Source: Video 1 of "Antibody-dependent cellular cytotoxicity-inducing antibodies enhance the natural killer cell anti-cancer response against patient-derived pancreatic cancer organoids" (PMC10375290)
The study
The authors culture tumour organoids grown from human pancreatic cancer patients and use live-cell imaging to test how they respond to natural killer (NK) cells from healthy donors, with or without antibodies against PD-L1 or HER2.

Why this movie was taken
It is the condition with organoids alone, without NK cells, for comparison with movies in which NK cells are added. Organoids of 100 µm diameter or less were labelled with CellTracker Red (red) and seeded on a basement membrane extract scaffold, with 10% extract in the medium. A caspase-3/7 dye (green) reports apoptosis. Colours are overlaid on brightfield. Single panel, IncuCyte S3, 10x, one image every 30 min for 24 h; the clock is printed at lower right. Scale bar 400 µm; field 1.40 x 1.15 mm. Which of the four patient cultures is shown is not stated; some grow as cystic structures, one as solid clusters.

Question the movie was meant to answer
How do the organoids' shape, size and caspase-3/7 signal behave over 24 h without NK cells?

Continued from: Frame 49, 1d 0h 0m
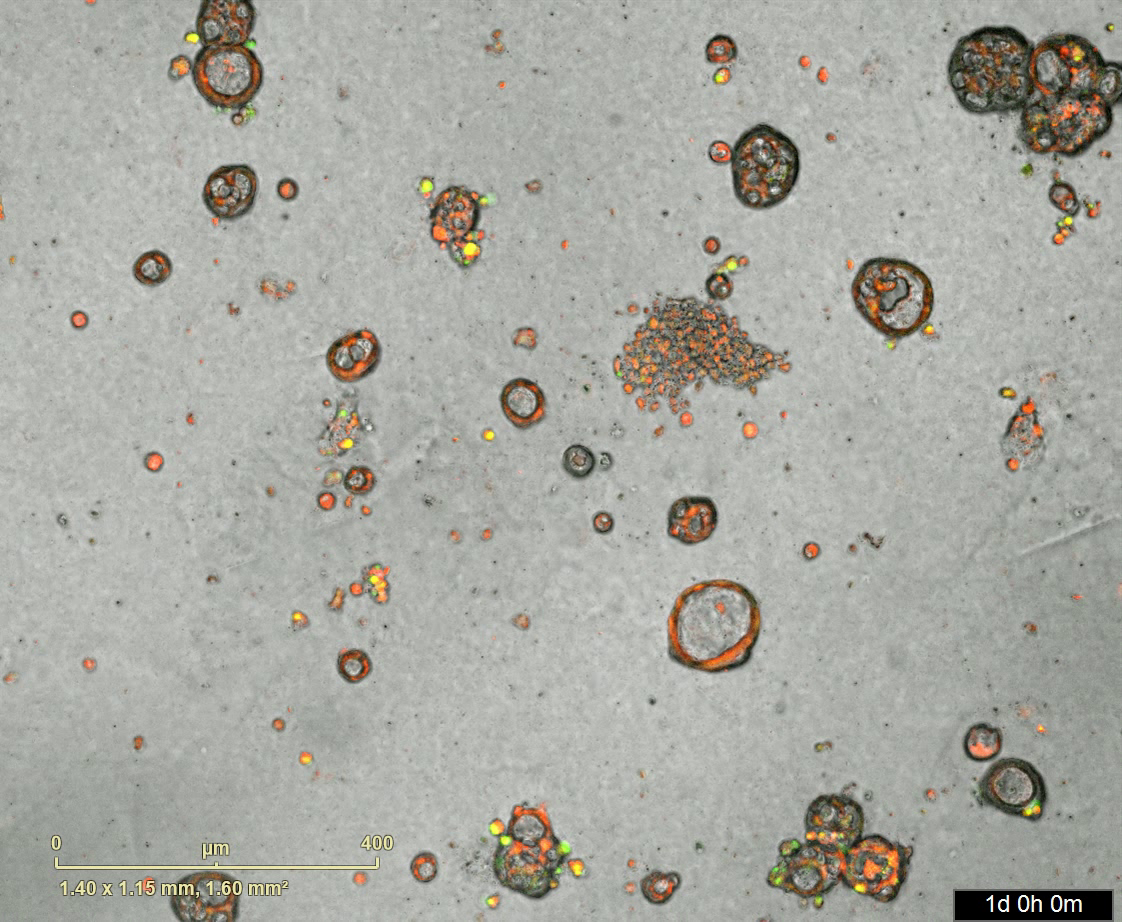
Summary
These tumour cells form closed epithelia around fluid-filled lumens, so organoid size reflects fluid balance and wall tension as well as cell number. The largest cyst shrank from about 120 × 90 µm to 94 × 80 µm in the first 30 min, probably by leaking, and was smallest at 2 h 30. It refilled from 3 h, regained its starting area at about 13 h and reached about 118 × 117 µm by 24 h, its wall closed and without clear caspase signal. Similar sudden collapse and re-expansion is known in other pancreas- and bile-duct-tumour-derived organoids (PMC7903752). Several other intact organoids gained about 20 to 60% in projected area. The two-compartment organoid beside the aggregate rotated, reversed briefly at 4 to 6 h, then turned steadily, so some apparent lumen changes were only changes of view.

Apoptosis stayed patchy but increased. The aggregate's caspase signal peaked at about 2 h and fell about tenfold by 12 h, while its CellTracker signal rose. Caspase signal appeared in the ring of the cyst left of the aggregate at 2 to 2 h 30, and that ring collapsed for good at 12 h. It appeared in the right member of the trio from 4 h 30 and in cells outside the bottom-centre organoid from 5 h to 8 h 30. Some organoids lobed and became round again. One small cluster attached and contracted into a spindle by 9 h 30.

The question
The movie answers this partly. Without NK cells, most large organoids persist for 24 h, with rounded or reversibly altered outlines and stable or larger size (compare 0 h and 24 h), although dark, slightly defocused rims make some of the gain uncertain. The early deflation and the refilling by 9 h 30 and 17 h show that size can fall without apoptosis. Outside the aggregate, caspase-positive area rises roughly sevenfold from a low start, mainly around the trio, the bottom-centre organoid and small clusters (9 h 30, 17 h, 24 h), without general spread into large walls. In the companion movies with fewer and more NK cells, caspase-positive area relative to CellTracker area climbs much higher (about 0.1 to 0.8 and 0.24 to 1.3, against 0.05 to 0.15 here), though part of that signal comes from the NK cells themselves. CellTracker dims in some intact organoids yet brightens in the aggregate and stays bright in caspase-positive bodies, so its level does not report survival. One field and focal plane cannot give growth or death rates or establish an NK effect.

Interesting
1. Cells appear to leave the wall before they die. At the bottom centre, cells sit outside the wall, CellTracker-bright and caspase-negative, from about 1 h 30 to 2 h 30, and turn caspase-positive from 5 h to 8 h 30; a rim cell on the two-compartment organoid does the same. Live extrusion followed by death from lost attachment would fit, and some tumours extrude cells basally (PMC4337653). Confidence is fairly high for the order, low for the cause, since seeded single cells could have stuck there. One caspase-positive body instead lies inside a lumen, in the organoid to the trio's right (18 h 30). Confocal imaging with membrane, apical and basal markers would test it.

2. The lower organoid of the upper-left pair goes from several lumens to one ringed lumen by about 16 h, and from about 63 to 84 µm (0 h, 17 h, 24 h). Lumens probably merged and filled, as pressure drives in pancreatic spheres (PMC12238380); confidence is moderate, since the ring persists. Three-dimensional imaging would confirm merging, and blocking CFTR or other ion transport would test fluid secretion.

3. The two-compartment organoid rotates, by roughly 250° from 12 h to 24 h, while an outside caspase-positive body, carried round in the first 2 h, later stays nearly in place. Collective crawling on matrix is likely; confidence is high for rotation, low for mechanism. Nuclear tracking, with integrin or myosin inhibition and fixed beads in the matrix, would separate crawling from passive rolling.

